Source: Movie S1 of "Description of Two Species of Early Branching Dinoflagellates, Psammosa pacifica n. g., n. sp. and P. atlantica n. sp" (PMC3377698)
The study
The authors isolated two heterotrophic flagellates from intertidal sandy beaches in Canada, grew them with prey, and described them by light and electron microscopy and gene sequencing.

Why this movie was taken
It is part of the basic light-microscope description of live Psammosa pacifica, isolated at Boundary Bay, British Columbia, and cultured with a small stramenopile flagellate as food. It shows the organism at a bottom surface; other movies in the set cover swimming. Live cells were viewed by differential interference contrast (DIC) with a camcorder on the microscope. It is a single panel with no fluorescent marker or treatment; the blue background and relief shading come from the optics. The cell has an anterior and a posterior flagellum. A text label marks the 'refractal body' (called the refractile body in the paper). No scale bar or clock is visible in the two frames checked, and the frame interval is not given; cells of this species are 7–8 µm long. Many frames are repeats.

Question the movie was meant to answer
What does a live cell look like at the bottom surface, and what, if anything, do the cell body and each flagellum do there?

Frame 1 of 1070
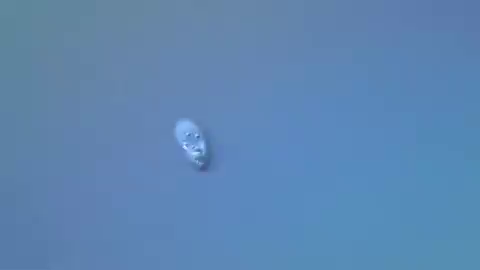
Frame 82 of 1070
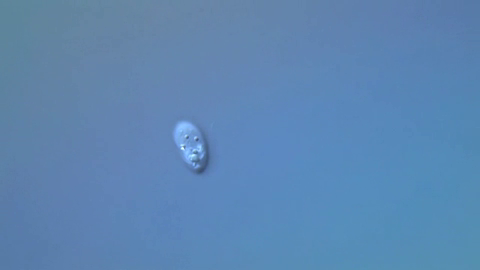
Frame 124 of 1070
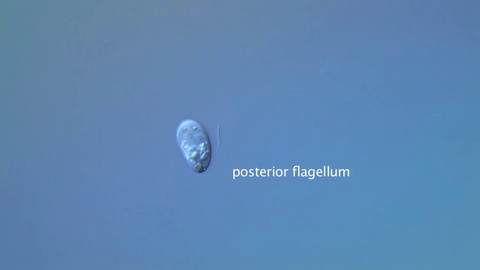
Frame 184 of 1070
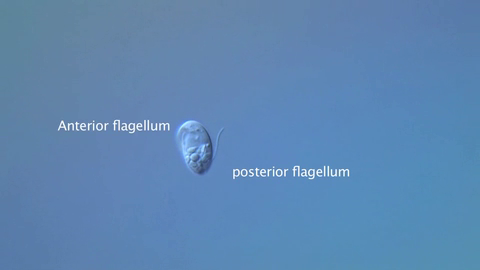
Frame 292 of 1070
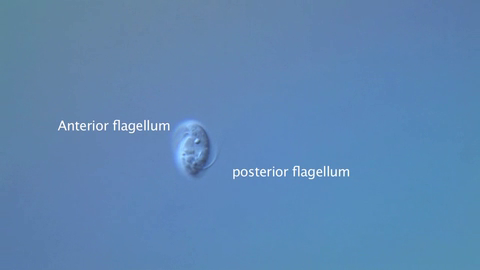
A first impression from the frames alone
The cell pivots about an off-centre point on one flank, close to the bright inclusion, not about its middle. Seen: by eye on the close-ups, the bright mid-flank inclusion stays almost still in the field (frames 31, 62, 123, 763, 766, 977, 1007, 1038, 1069). Its net shift is under about a tenth of a cell length, while the cell turns by about 160° and its centre moves by about a third of a length. The centre moves first toward the posterior end, then sideways, then back as the cell turns, as it would on an arc around that flank. The main exception is a temporary slip near frames 904-950. This revises my earlier reading of loose turning about the middle, and it turns the unexplained creep into part of the same rotation. Inference: a weak adhesive or frictional contact lies on or near that flank, and the posterior flagellum on the other flank supplies torque. Such a contact could let a surface predator scan its surroundings without leaving. The inclusion itself need not be the attachment; it may only mark its position. The paper's background mentions no attachment site.

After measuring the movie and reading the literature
One resting cell turns about its flank
In the one resting cell filmed, a tiny marine predator swivels by about 170 degrees around a spot on its side, near where its short, quiet front flagellum leaves the body, and not around its tip as its authors describe for bottom cells; whether anything holds that spot to the bottom is untested.

What is not tested comes first: nothing in this film shows contact directly, and the indirect test for it was inconclusive. What is shown is a movement pattern in one cell.

Psammosa pacifica is a small predatory flagellate near the base of the dinoflagellates. One cell lies on the bottom and turns clockwise by about 170 degrees. I tracked its outline and asked which body point moves least. That point lies on the flank opposite the posterior flagellum, slightly forward of centre, about 1.4 um off centre if the cell is 7-8 um long. It wanders 1.8 pixels rms, against 7.9 for the centre and 18.5 for the marked anterior tip. The bright inclusion lies 2-3 pixels away. A pivot fitted on part of the film predicts the rest in both half splits and in all three left-out thirds. The first reader's gap frames and an intensity registration agree.

The hinge is loose. Over 12-48 frames it explains under a third of the movement, the local fit lies nearer the midline, and a small set of backward turns even gave the other flank. Frames 1-150 and 766-890 alone barely distinguish flank from centre. So the flank pivot describes the long-term turn, not each jerk.

Stage drift is excluded only around frames 331-591, when a speck was in focus and still. By eye, the ventral notch and groove are sharpest near that focal level.

Why the flank? The drawing and scanning micrographs show the short anterior flagellum leaving at this kink, and the text says it hardly moves in resting cells. A soft contact there is my preferred inference. Contact of the ventral edge or plain friction would look alike. Free circling also fixes a pivot in the body: simulations exclude it if drift is estimated over 30 frames, but not over 100 or more. Torque from the posterior flagellum was not measured.

The paper says that on the bottom cells circle tightly 'pivoting around the cell apex'. This resting cell does not; the authors' phrase may refer to the swimming cells. One spiralling cell in Movie S2 keeps its axis nearer tangential than radial, but tilted in the opposite sense, so it supports only an off-axis centre and not the same flank. Movie S3 showed no resting cell.

Tethered rotation is known in sperm, and the related Colponema edaphicum attaches by its posterior flagellum tip. I found no report of a flank pivot in Psammosa. It is a modest correction from 1 of 1 resting cell.

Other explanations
1. Free circling with a steady thrust-to-torque ratio, no contact (about 25%). For: gives a body-fixed pivot; simulated free drift reproduces the fit if diffusion is taken from 100- or 300-frame lags (P=0.22, 0.94). Against: excluded if taken from the 30-frame lag (P=0 of 1000); observed pivot MSD stays at 3.8-6.7 px2 from 100 to 900 frames while the centroid's reaches 396. That plateau is partly in-sample.
2. Friction or gravity on a convex ventral side, without adhesion: inside the 65% contact reading and not separable here.
3. Stage motion mimicking a flank pivot (about 3%). Against: static speck within frames 331-571 while the pivot is off-centre. Untested after about 591.
4. Focus or DIC bias of the outline (about 5%). Against: inclusion itself nearly still, registration agrees.
5. Pivot about the apex, as in the paper: rejected for this cell (apex rms 18.5 px).
6. The inclusion as anchor: not supported; it is an internal body, so a marker at most.

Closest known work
Nearest: PMC3377698 (source, opened in passages): resting cells and a tight circle pivoting around the apex. Left as new: the measured pivot of this resting cell is on the flank.
PMC3989336 (opened in passages): Colponema edaphicum, an alveolate, attaches by the distal end of the posterior flagellum and jerks back and forth; different site, no pivot.
PMC5680276 (opened in passages): human sperm tethered by the head rotate about the tethering point; same physical kind if there is a contact here.
PMC13128348 (opened in passages): Nebulomonas attaches its posterior flagellum to the surface; no flank pivot found.
PMC3879320 (opened in passages): P. pacifica ultrastructure; searched words returned nothing on pivoting or attachment.

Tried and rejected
Confinement as proof of attachment: withdrawn, because free-circling simulations pass or fail depending on the lag used. Forward against backward turns: few backward events, unstable, one opposite-flank fit. First outline pass merged text with the cell; replaced. First S2 pass locked onto the label arrow; redone. Specks outside frames 331-591 were not separable from compression noise. Flagellar beat timing against jerks was not measured, because of a regular whole-frame rhythm, probably compression.

